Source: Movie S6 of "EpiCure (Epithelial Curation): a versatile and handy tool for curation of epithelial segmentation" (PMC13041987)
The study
The authors present EpiCure, a napari plugin for checking and manually correcting cell segmentation and tracking in 2D movies of epithelia, and try it on tissues from several animals.

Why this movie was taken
It is the zebrafish example among the test tissues; the recording comes from an earlier study (Mancini et al., 2023). It shows the neural stem cell layer of the adult telencephalon. Left: the fluorescence image, with gfap:Zo1::mKate2 marking cell contours (Zo1 is a junction protein; grey) and deltaA:eGFP, a reporter for the Notch ligand gene deltaA (called orange in the caption, yellow in the frames). Middle ("Uncorrected"): the computed segmentation before curation. Right ("Corrected"): the segmentation after manual curation by a user. Fill colours in these two panels are computer labels for individual cells, not fluorescence. There are 11 frames, one every 60 h; the printed clock runs from 0 to 600 h. Scale bar 15 µm.

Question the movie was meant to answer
How do the cell outlines and labels before and after manual curation compare with each other and with the fluorescence image over time?

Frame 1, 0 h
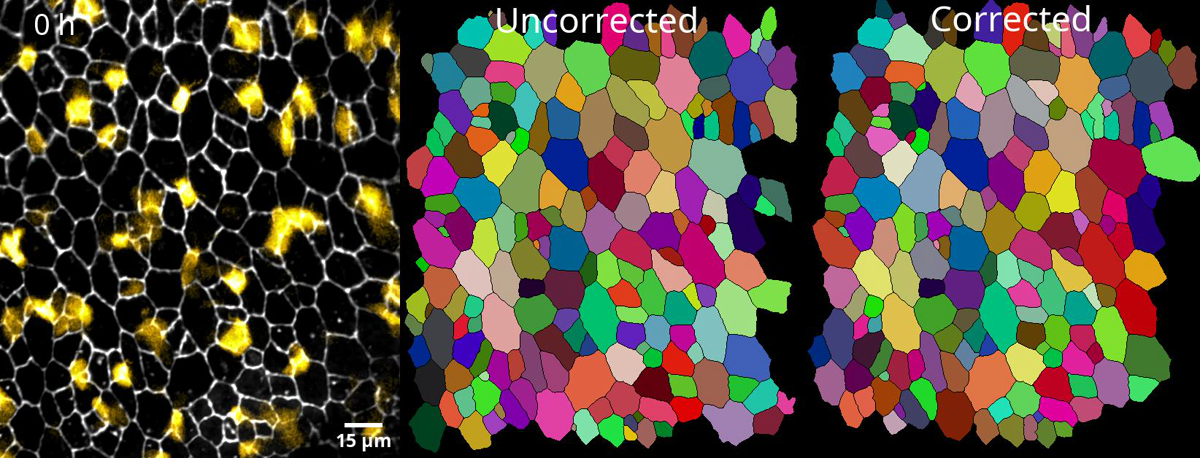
The tissue is the germinal layer of the adult zebrafish pallium, a sheet of radial-glia neural stem cells (NSCs) whose apical faces tile the ventricle. Zo1 collects at the apical junctions, so each outline is one cell's apical domain. DeltaA:eGFP instead fills the whole cell, and in earlier work it appeared to spread into neighbours because positive cell bodies balloon beyond their apical surface [PMC10854430]; a GFP patch therefore need not match the outline above it. In the same work most NSCs stayed quiescent for weeks, while deltaA marked those committed toward neurogenesis; these can present Delta ligand and restrain their neighbours. Following such slow choices over 600 h requires each cell to be recognised again every 60 h, which is where segmentation and tracking are tested.

At the start the sheet is a continuous mosaic of very unequal apical areas, with broad polygons interspersed with small cells, singly or in groups. DeltaA:eGFP is on in a scattered minority, mostly isolated or in small groups and often in smaller domains, a spacing compatible with lateral inhibition but not proof of it; division or fate cannot be read from one time point. Both segmentations reproduce the mosaic closely in the interior. They differ most clearly at the right margin, where the uncorrected version has small fragments and gaps and the curated one has fuller cell outlines.

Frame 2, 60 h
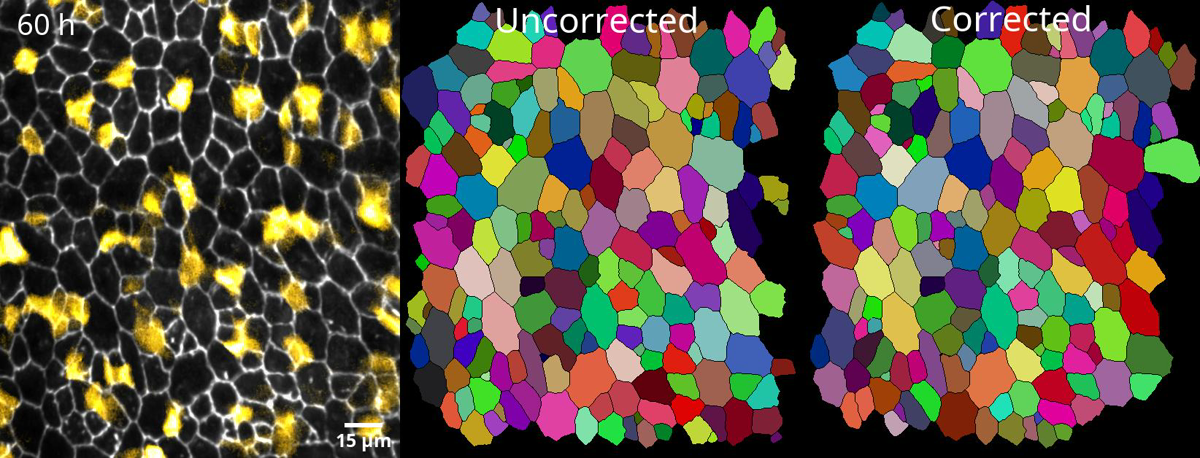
Over 60 h the NSC sheet keeps most of its cells and neighbour relations while a few cells change state. The broad apical domains are recognisable in place, as expected of a largely quiescent population. Near the upper edge of the imaged sheet, one broad deltaA-negative domain is replaced by two adjoining domains of equal size, each about half of the original. This is probably a division, though mitosis itself falls between time points. Both daughters are dark, so neither has clearly engaged the reporter yet. The curated map gives the pair two new labels, whereas the uncorrected one leaves the mother's label on one daughter.

DeltaA:eGFP mostly persists in the same cells, partly because GFP is stable. It strengthens in a dim cell and appears right of centre in a small cell that was dark at 0 h and has not divided meanwhile, suggesting newly engaged deltaA promoters. One bright polygonal patch now shows a narrower, three-armed signal wedged between dark neighbours. The Zo1 outlines around it barely change, so the deltaA-positive cell body has probably reshaped beneath its neighbours.

Interior labels carry over in both versions. At the right margin, some uncorrected labels switch, whereas the curated cells keep theirs.

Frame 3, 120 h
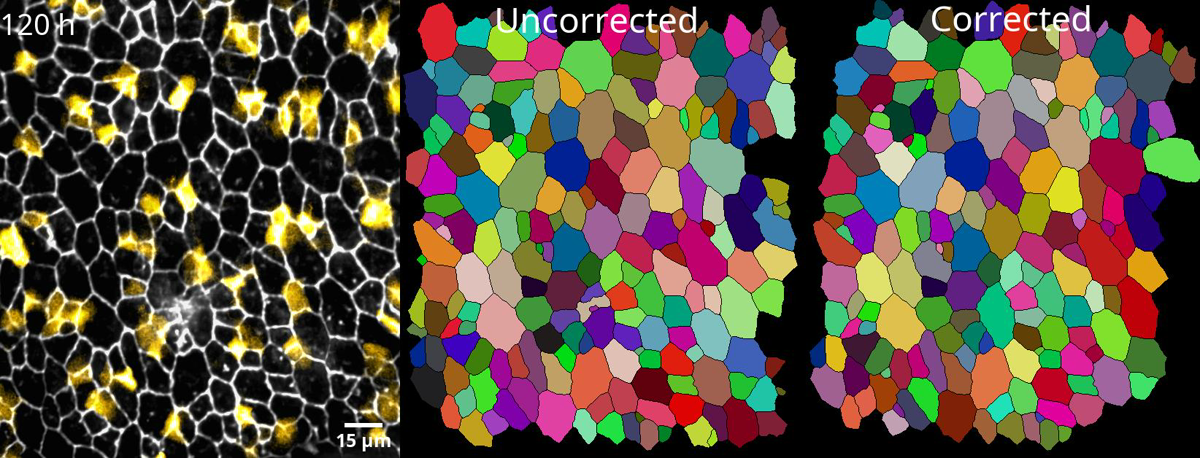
Over these 60 h one more broad progenitor probably divides, while most of the NSC sheet stays put. At the lower left margin of the imaged area, a large deltaA-dark domain is crossed by a new, sharp Zo1 contour and becomes two dark domains, although deltaA-positive cells crowd one side of the pair. Neither daughter has clearly engaged the reporter, and mitosis was not caught.

Two other apparent pairs are not divisions. Right of centre, a deltaA-positive cell and its dark neighbour already had a contour between them at 60 h; the uncorrected map had fused them and now separates them. Higher in the sheet, an unequal deltaA-positive pair was likewise two outlined cells from the start in the curated map.

Near the upper left, the small deltaA-positive domain next to the lower daughter of the 60 h pair shrinks, and the uncorrected map drops it although curation keeps it. In earlier work, delaminating cells were the smallest in the layer and almost all deltaA-positive [PMC10854430], so this cell may be on its way out. Other positive cells show narrower GFP over unchanged outlines, which says little about their apical surface.

Diffuse signal obscures the Zo1 contours below centre. The uncorrected map puts jagged fragments there, whereas curation restores smooth cells.

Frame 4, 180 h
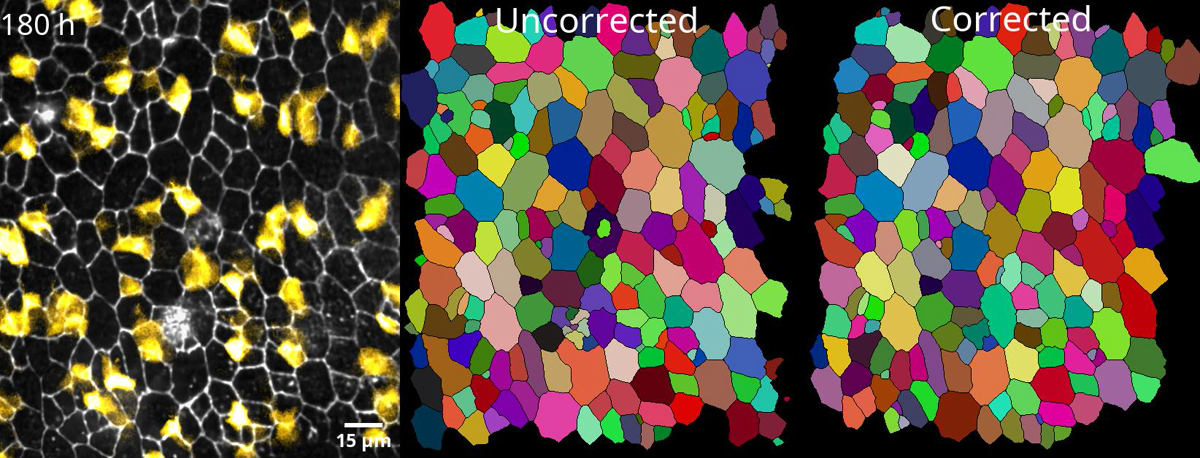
The NSC sheet stays largely quiescent this interval, but the lineage begun at 60 h moves on near the upper left. In the curated map, the lower daughter of that pair is replaced by a broad domain and a much smaller one, and DeltaA:eGFP appears over the boundary between them, so a deltaA-positive cell has probably arisen there, though the new contour is hard to see in Zo1. Beside it, the small deltaA-positive domain that was shrinking at 120 h no longer has an outline in either map. GFP remains at that spot, as expected if a cell closed its apical surface and its body stayed just below: probably a delamination. In the lower left deltaA-positive cluster, one domain becomes a larger and a small one, both positive and separated by a new contour.

In the elongated cluster at upper right, the uncorrected map adds a tiny fragment, but curation keeps one domain. The unequal deltaA-positive pair also remains two curated cells; the uncorrected map has merged them. DeltaA:eGFP brightens generally alongside dimmer Zo1, which may be acquisition rather than promoter activation.

Granular Zo1 signal intensifies below centre and newly covers a broad dark cell nearer the centre. Its cause is unknown, perhaps redistributed junction protein or material on the ventricular surface. The uncorrected map breaks that cell into a ring and core, whereas curation keeps one cell. Uncorrected right-margin cells also disappear, which is segmentation loss, not cell loss.

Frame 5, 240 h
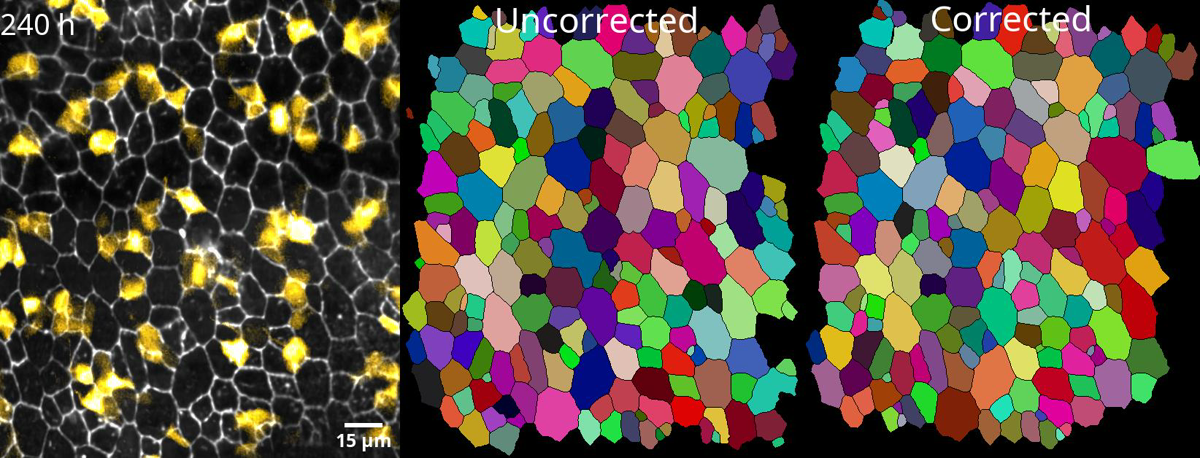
The NSC sheet stays mostly quiescent, but one broad stem cell above centre probably divides. A deltaA-dark domain of roughly 230 µm² becomes two adjoining cells separated by a sharp new Zo1 contour. The upper daughter is dark and the lower, somewhat smaller one carries faint DeltaA:eGFP that was absent from the mother. In earlier work, dividing deltaA-negative NSCs regularly gave one deltaA-negative and one deltaA-positive daughter, with reporter onset at or just after division [PMC10854430]; this pair fits. Left of centre, a weakly positive domain becomes a larger dim cell and a small one under bright GFP, probably another unequal division. Right of centre, the deltaA-positive cell and its dark neighbour are separated again in the uncorrected map, but they were distinct cells already.

The granular Zo1 patches below centre and over the broad dark cell have largely cleared, leaving intact cells beneath and only a smaller haze near the centre. This favours transient surface material over lasting junction remodelling. The uncorrected map accordingly loses its ring-and-core error and most jagged fragments; small domains that vanish there were mostly such fragments, not cells. One broad cell that it had split at 180 h is whole again, as the curated map showed throughout. Uncorrected right-margin cells also reappear, confirming that they were never lost from the tissue.

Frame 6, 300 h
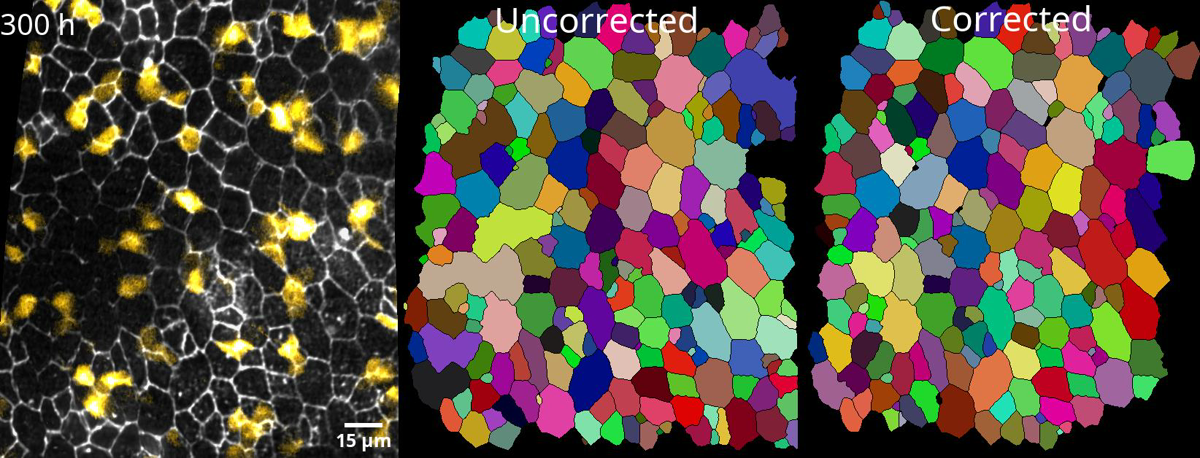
The NSC sheet probably stays intact this interval, although Zo1 contours fade or vanish across a patch left of centre. DeltaA-positive cells inside the patch keep their positions, with softer, dimmer GFP, and broad neighbours around it hold their places. Real junction disassembly should let these cells shift or change shape, so local loss of focus or signal is the likelier cause; fading of the dimmest deltaA cells there cannot be read as promoter shutdown.

Just above the patch, where contours stay sharp, the faintly deltaA-positive daughter of the pair that appeared at 240 h becomes strongly positive while its apical domain shrinks to less than half and rounds up. Its sibling stays dark, so the two have diverged within 60 h of being first seen apart: the positive one is probably advancing toward neurogenesis. Right of centre, the deltaA-positive cell that switched on at 60 h becomes two small domains in both maps. GFP covers both, as expected when a positive progenitor divides and both daughters inherit reporter.

Granular Zo1 signal spreads again below centre, so the clearing at 240 h was temporary and its cause remains open.

With contours missing, the uncorrected map fuses neighbours into oversized domains. Curation keeps separate cells there, presumably guided by adjacent time points.

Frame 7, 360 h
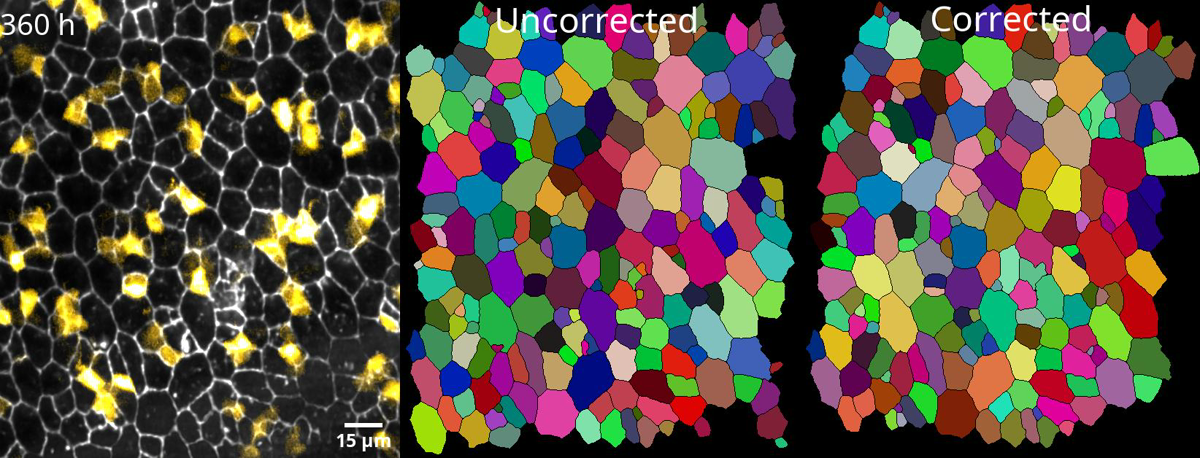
The NSC sheet proves intact where it seemed to dissolve at 300 h, and several progenitors have probably divided in and around that area. Sharp Zo1 contours return left of centre between the same broad neighbours, and DeltaA-positive cells there are still in place. Disassembled and rebuilt junctions would probably have left cells rearranged, so lost focus or signal remains the better reading, and brighter GFP here cannot be taken as promoter activation.

Left of and above centre, a broad deltaA-dark stem cell of about 195 µm² is now two cells of similar size divided by a crisp new contour, both essentially dark. Several deltaA-positive domains also become pairs: one left of centre shows a new contour across it with GFP concentrated in the smaller half, and a narrow triangular one right of centre becomes two small positive domains. The bright daughter from the 240 h pair gains a tiny sibling outline in the curated map, less certainly. In earlier work deltaA-positive NSCs gave two positive daughters, often differing in GFP [PMC10854430], as here.

Granular Zo1 signal remains below centre but covers a smaller area, where the uncorrected map still contains small fragments.

The uncorrected map splits its oversized domains into cells but gives many new labels, so one poor time point could pass for cell loss followed by divisions. Curated cells there largely keep their labels, changing them mainly where a new contour divides a cell.

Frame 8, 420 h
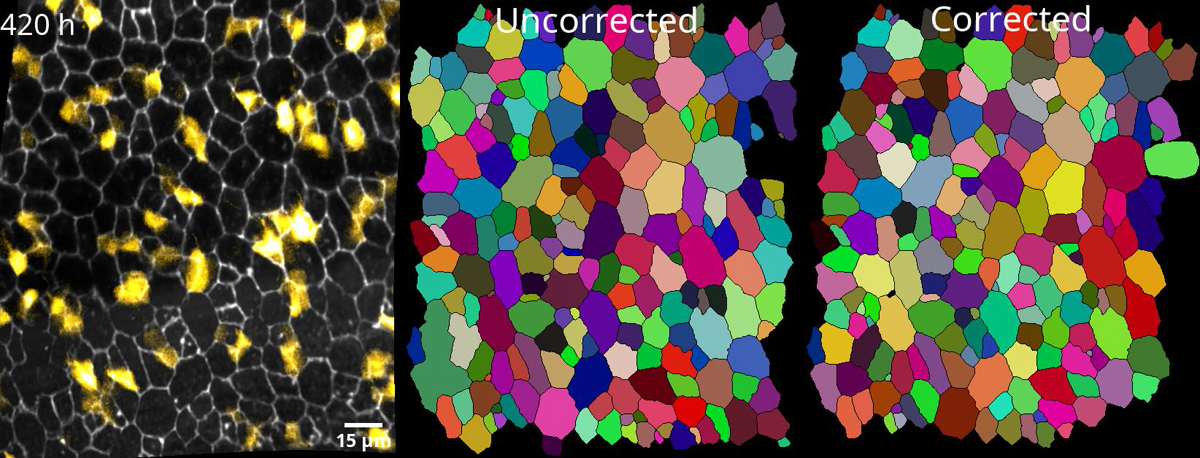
The NSC sheet stays largely quiescent while one more broad stem cell probably divides unequally. Near the centre, a deltaA-dark domain of about 150 µm² becomes two: a dark upper daughter and a somewhat smaller lower one filled with weak DeltaA:eGFP, with a Zo1 contour between them and new labels in both maps. Reporter onset in only one daughter fits the pattern known for deltaA-negative NSCs [PMC10854430]. Weak reporter also reaches the lower edge of the dark pair first seen at 360 h, though a bright neighbour there could be its source.

To the right of the new pair, reporter that was concentrated in a small wedge now covers a longer oval, and the compact, band-like positive cell to the lower left looks broader and rounder. Their curated apical domains stay small, so these changes more likely show cell bodies bulging beneath neighbours, or focus, than growth of the apical surface or new expression.

The granular Zo1 patch has cleared, exposing several small, cleanly outlined domains. This again favours transient surface material over junction breakdown.

Zo1 contours fade toward the lower left, and the uncorrected map fuses four cells there into one oversized domain. Curation keeps them separate, so this is probably not real cell loss.

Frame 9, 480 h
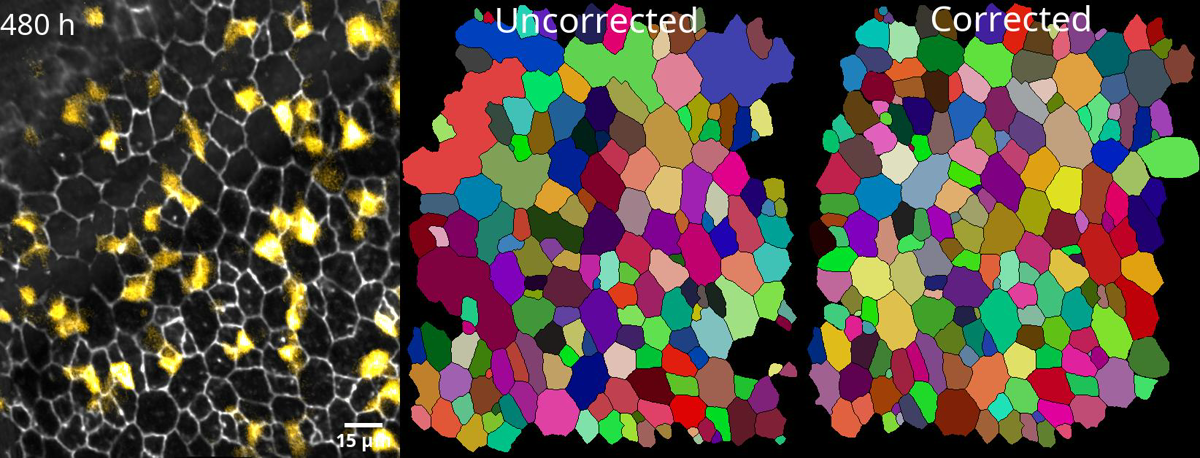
The NSC sheet probably gains one division this interval, in one of its broadest stem cells. Toward the upper right of the tissue, two adjoining cells replace a deltaA-dark domain of about 310 µm², with new labels in both maps. Faint DeltaA:eGFP now lies over the right-hand one, suggesting unequal daughters that engage the promoter differently, though mitosis was not caught. In earlier work a large apical area raised the chance that an NSC divides [PMC10854430], which fits this mother.

Above centre, the oval GFP patch of the daughter lineage first seen at 240 h narrows to a thin strip. Curation places it over a small domain beside a broader sibling, and that small domain has not closed, so the narrowing probably shows the cell body rather than apical constriction; focus may contribute.

Zo1 contours fade across the upper left under diffuse haze, and DeltaA:eGFP there dims and blurs with them. Loss of focus or signal is likelier than simultaneous junction loss and promoter shutdown. The uncorrected map fuses many cells into giant domains, up to about eight in one, whereas curation keeps them separate. Contours at the lower left have meanwhile sharpened, and the oversized domain of 420 h is again several cells, confirming that those cells were never lost.

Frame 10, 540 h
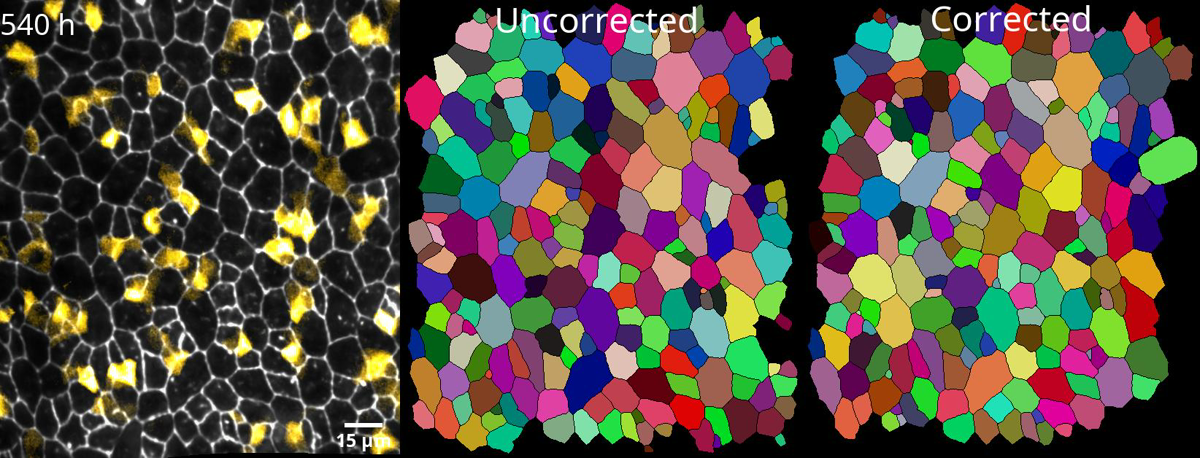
The NSC sheet is intact where it seemed to dissolve at 480 h, and several stem cells have probably divided elsewhere. Sharp Zo1 contours return across the upper left and left of centre, enclosing separate broad cells between familiar neighbours. DeltaA-positive cells there look crisp and bright again, supporting lost focus or signal over junction breakdown, so their brightening is not evidence of new promoter activation.

Two broad deltaA-dark cells, each about 225 µm², become pairs of nearly equal domains. Right of centre, one daughter stays dark and the other carries faint DeltaA:eGFP; near the lower edge, both daughters are still dark. At upper right, the faintly positive daughter seen at 480 h is itself replaced by a larger and a small domain, both with reporter, so it has probably divided again within one interval. Above centre, GFP in the 240 h lineage is compact again over its small domain, which has not closed.

Left of centre, tiny domains beside deltaA-positive cells vanish from the uncorrected map, but curation retains them, so they are merges rather than delaminations.

The uncorrected map breaks its giant domains back into cells, many with new labels, so recovery could pass for a burst of divisions. At upper right it does the opposite, fusing the 480 h sisters into one cell again. Broad curated cells keep their labels except where new contours divide them.

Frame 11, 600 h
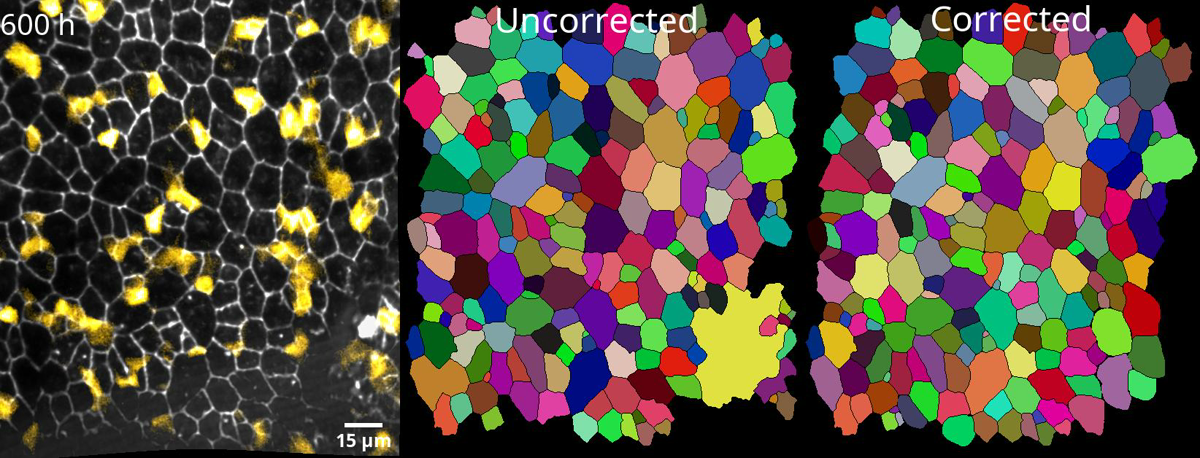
The NSC sheet stays mostly in place but probably adds several divisions. At left in the upper half, one broad deltaA-dark domain becomes two smaller adjoining dark cells, so neither daughter has yet engaged the reporter. Lower down, a second broad dark domain beside a deltaA-positive cluster becomes a dark upper cell and a lower one over which GFP now lies, probably another unequal pair although the cluster is close. Two recent deltaA-positive daughters, right of centre and at upper right, each gain a small positive sister in the curated map, suggesting that they have divided again. Near the lower edge, one of the two dark sisters of 540 h now carries GFP while the other stays dark, despite generally poorer signal there.

Within the lower left cluster, the small deltaA-positive domain that arose at 180 h and had become tiny has now lost its outline, compatible with slow apical closure and delamination. The positive cell above centre still has its small apical domain.

Zo1 contours fade across the lower sheet beneath haze, beside a newly bright patch at the right margin, and GFP there mostly dims. Given earlier recoveries, lost focus or surface material is likelier than junction breakdown, though no later frame can confirm it. The uncorrected map fuses the lower right into one giant domain; curation retains separate cells, most with their earlier labels.

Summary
Adult pallial neural stem cells (NSCs) form an epithelial sheet whose apical junctions carry Zo1. In earlier work most stayed quiescent for weeks, while deltaA marked cells committed to neurogenesis [PMC10854430]. Here the sheet behaves as mostly quiescent: from 0 to 600 h about 70% of the curated cells present at the start keep their label, most broad deltaA-dark domains hold their places, and scattered deltaA-positive cells largely persist, partly because GFP is stable.

Change is sparse but organised into lineages. About ten broad deltaA-dark domains (roughly 150-310 µm²) become adjoining pairs, probably by division, at 60, 120, 240, 360, 420, 480, 540 and 600 h. In at least six, deltaA:eGFP appears in one sister only, at first sight or one interval later (240, 420, 480, 540, 600 h). Smaller deltaA-positive cells also split, notably at 300, 360 and 600 h. Two small deltaA-positive domains lose their outlines in the curated map, by 180 and 600 h, compatible with delamination. GFP patches change shape more than outlines do, because positive cell bodies bulge beneath their neighbours.

Zo1 contours fade left of centre at 300 h and across the upper left at 480 h, then return around cells still in place. Lost focus or signal explains this better than junction breakdown.

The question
Where Zo1 contours are sharp, both versions mostly match the fluorescence (interior at 0 h), though the uncorrected map sometimes fuses or splits distinct cells there too (60-240 h). Where granular signal covers cells, it makes fragments and a false ring and core (180 h). Where contours fade, it fuses up to about eight cells (300, 420, 480, 600 h), then gives many new labels on recovery (360, 540 h), imitating cell loss and division. It also hides true lineages, leaving a mother's label on one daughter (60 h) or re-fusing sisters (480 h pair at 540 h). Only about a third of its starting labels last to 600 h, against about 70% after curation; true divisions account for part of the curated turnover. Returning contours support curation at 360 and 540 h; at 600 h nothing later can check it. Without independent ground truth these are label lifetimes, not error rates, and curated outlines in faded regions are partly inferred.

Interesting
First, reporter onset follows division of dark stem cells, in one sister (clearest at 240 and 420 h, and one interval late in a 540 h pair). This matches earlier findings on this preparation [PMC10854430]; I am fairly sure of the pairs and moderately sure of the asymmetry. Imaging every few hours with a destabilised deltaA reporter and a Notch-activity reporter would show whether divergence precedes or follows cytokinesis.

Second, new deltaA-positive daughters may divide again quickly and unequally: the 240 h daughter by 360 h, the 480 h daughter by 540 h, and one of the 540 h daughters by 600 h. This could be a short amplifying burst after commitment. Confidence is low to moderate, because the small sister might be an existing cell newly resolved beneath GFP; a nuclear marker with a cell-cycle reporter would decide.

Third, granular Zo1 signal below centre appears and clears repeatedly (strong at 180 h, reduced at 240 h, renewed at 300 h, gone at 420 h) over intact cells. It may be ventricular debris, phagocytes or redistributed junction protein. I favour surface material, with low confidence; macrophage markers and endogenous Zo1 staining could separate these.

